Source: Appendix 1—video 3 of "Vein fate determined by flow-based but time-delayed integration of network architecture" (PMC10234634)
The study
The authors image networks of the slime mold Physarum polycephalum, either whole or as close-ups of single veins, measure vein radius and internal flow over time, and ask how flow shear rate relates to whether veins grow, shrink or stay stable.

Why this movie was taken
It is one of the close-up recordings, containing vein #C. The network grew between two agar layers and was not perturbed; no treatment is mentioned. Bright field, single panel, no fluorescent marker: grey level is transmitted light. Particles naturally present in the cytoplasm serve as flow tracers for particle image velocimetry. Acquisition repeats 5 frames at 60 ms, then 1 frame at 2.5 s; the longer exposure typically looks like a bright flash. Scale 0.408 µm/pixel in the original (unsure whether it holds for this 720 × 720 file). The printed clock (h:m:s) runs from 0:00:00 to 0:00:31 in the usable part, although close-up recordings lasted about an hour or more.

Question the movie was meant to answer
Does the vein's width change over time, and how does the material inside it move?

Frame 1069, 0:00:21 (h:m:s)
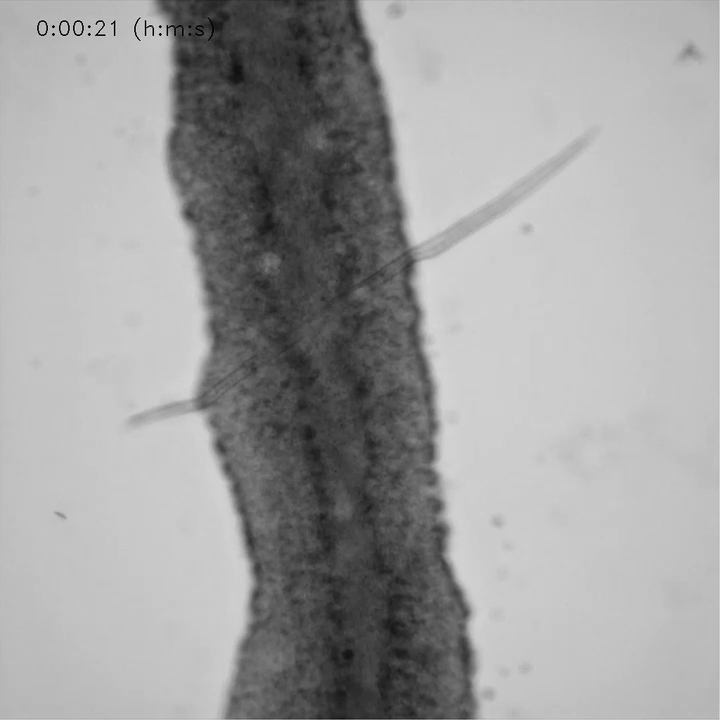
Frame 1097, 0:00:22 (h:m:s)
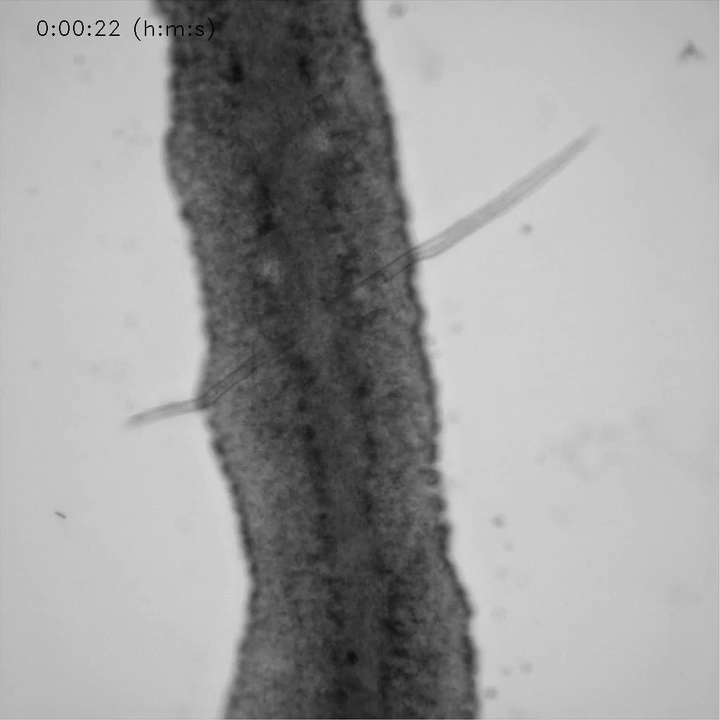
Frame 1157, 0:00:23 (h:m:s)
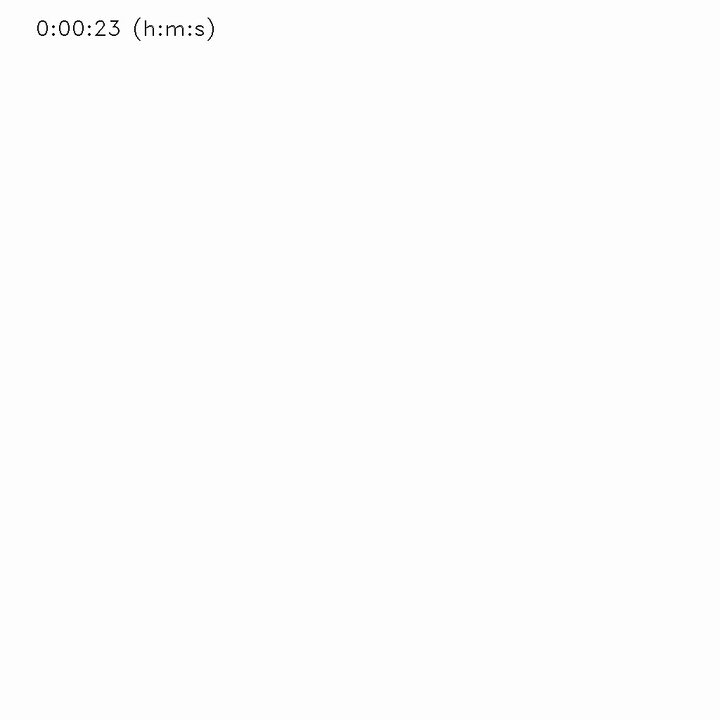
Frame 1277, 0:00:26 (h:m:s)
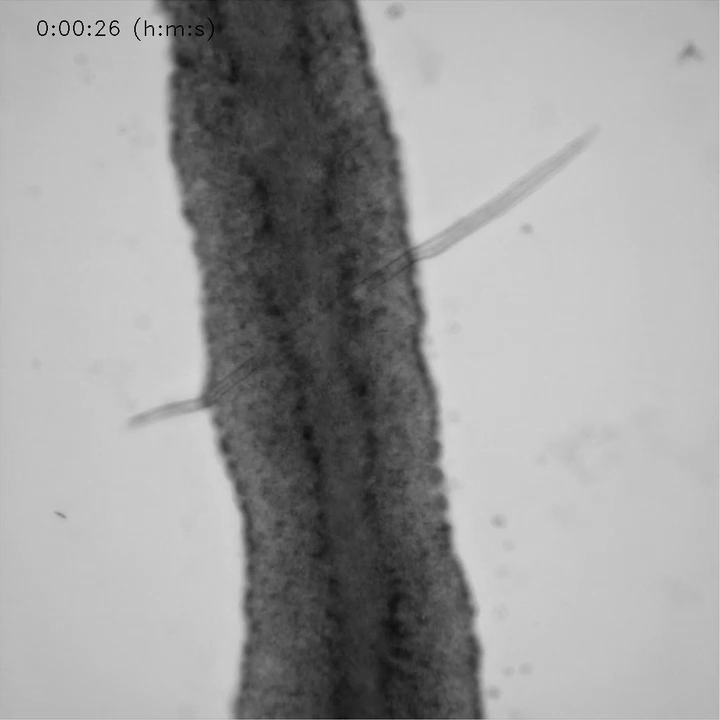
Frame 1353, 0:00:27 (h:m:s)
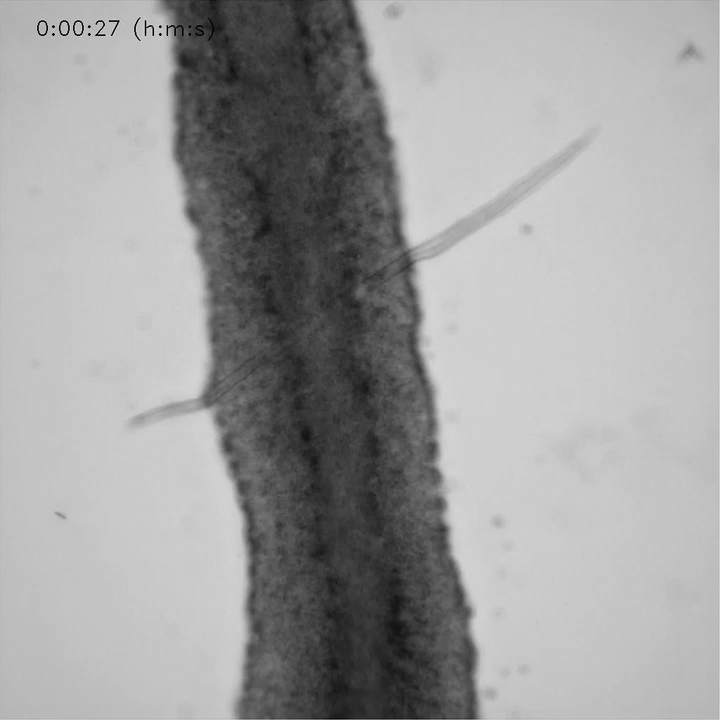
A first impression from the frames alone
The apparent channel widens while the whole vein narrows. The dark bands near the waist lie about 21 µm apart at 0:00:22 with the vein wide, and about 32 µm apart at 0:00:31 with the vein narrow (scale uncertain). The first narrowing from 0:00:10 to 0:00:18 left the spacing near 25 µm, so this is not simple counterphase breathing. Lumen and outline are usually expected to narrow together in a peristaltic tube. The fast flow at 0:00:22-0:00:29 precedes and overlaps this widening, so conversion of the inner ectoplasm to sol under shear is one guess; squeezing of fluid out of a sponge-like wall and rounding of a flattened tube are others. It matters because shear depends steeply on channel radius, which outer width would then misstate.

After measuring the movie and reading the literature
A slime mold vein's channel widens, its outline doesn't
In one slime mold vein the inner channel that carries the flow widened twice within about 13 minutes, from roughly a quarter to half of the vein's width, while the vein's outline did not widen; why it widened is not settled.

A Physarum vein is a soft gel tube around a channel of streaming endoplasm. The reader saw the dark bands bounding the channel move apart while the outline of vein #C narrowed. The bands do move apart: between frames 1097 and 1577 from 60 to 78 pixels in one clean stretch and 57 to 72 in another, as the outline fell from 228 to 211 and 222 to 211. Drift, focus and background were stable.

Three corrections follow. The printed clock is playback time, so the interval lasted about 90 s (a check with the stated exposures). The micrometre values are probably 2.8 times too small (inference). And most of the outline narrowing is the ordinary contraction cycle: at matching phases, frames 857 and 1577, the channel still widens but the outline is nearly unchanged. The fair statement is that the channel widens without the outline widening.

The later file shows more. Cycle-averaged channel width runs 62, 71, 80, 69, 81, 102 pixels; the outline drifts from 221 to 208 and then stays flat. A motion map supports a widening flowing core, though it is noisy, depends on speed and disagrees with the bands in slow flow.

The cause is untested. Wall texture beside the channel moved outward by about 40-50% of the boundary's own shift in both same-phase episodes, and inward when the channel narrowed; but over frames 857-2241 it moved very little. So compression of the wall contributes, and gel-to-sol conversion, strain in an untracked inner rim, or a change of shape in depth may supply the rest. Optical density did not decide: it rose in one episode and fell in the other. Both widenings accompany strong flow, and width trails motion by about 28 s, yet the rate of widening seems to lead motion. Two episodes cannot give direction.

Channel widening without outline widening was found in 1 of 4 veins measured. Two of the other three show different mismatches: in #B both widths grow, in #D the outline grows while the core does not; #K shows none.

The paper plots one radius. For #C it dips slightly while shear climbs, then grows, which fits the outline seen here; the bore is not reported. Its Figure 1 inset shows a core narrower than the radius in #K. Flow-made, permeable channels are already described, and shear-dependent gelation too. What remains new is one measured time course, of interest because resistance depends steeply on bore.

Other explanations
1. Wall compression/squeezing as sole main cause: about 15%. For: outward wall displacement that falls off with distance, reverses with narrowing. Against: accounts for about half at best, and for little over 857->2241.
2. Gel-to-sol conversion as main cause: about 20%. For: the boundary outruns wall landmarks; shear-dependent sol-gel change is known in amoeba material. Against: inner wall landmarks do move outward; no direct sign of dissolution.
3. Rounding/flattening between agar sheets: about 15%. For: no depth information; could move wall texture outward as well. Against: moving core roughly doubles; core optical density does not rise steadily (0.53 at 1177, 0.46 at 1801, 0.41 at 4001).
4. Focus, drift, display or tracking artefact: about 3%.
5. Counterphase breathing: about 2%; explains the apparent simultaneous outline narrowing in the reader's interval, but not the same-phase widening.

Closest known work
Nearest opened: PMC6478327: in mesoplasmodia internal veins have no membrane or solid tube wall, 'channels are created by pressure-driven flow', vessels expand with inflow, and cytoplasm constantly leaves and enters the channel. Same: a compliant, permeable bore in ectoplasm. Different: starved morphotype and a circuit model; no bore-versus-outline time course in the passages read. Source PMC10234634 (opened): same movie, shear feeds back on one radius after 1-3 min. PMC3734023 (opened, passages): shear-dependent sol-gel state in an amoeba extract and living cells; not a vein measurement. Abstract only: PMC4057197 and PMC6688797 (poroelastic Physarum models), PMC10212557 (commentary). OCT work cited by the source (Bykov 2009) and the companion force-balance paper were not found in the searchable set, so earlier inner/outer diameter data cannot be excluded. Left as new: the measured time course in one vein.

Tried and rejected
First band tracker locked onto limits, replaced in a check. Lag-2.8-s motion widths too noisy in slow flow. PIV-like profiles failed because static upper and lower wall dominates; with static texture removed only coarse core displacements, low correlation at high speed, so no no-slip profile is claimed. The a check wall tracking mixed contraction phases; the 'three quarters compression' estimate drawn from it was rejected after the same-phase test. In a check some landmarks have forward-backward errors of 5-8 px and were not relied on. #D's first half is saturated and its exposure changes near frame 2000, so its widths are weak; other movies were measured by motion width only.

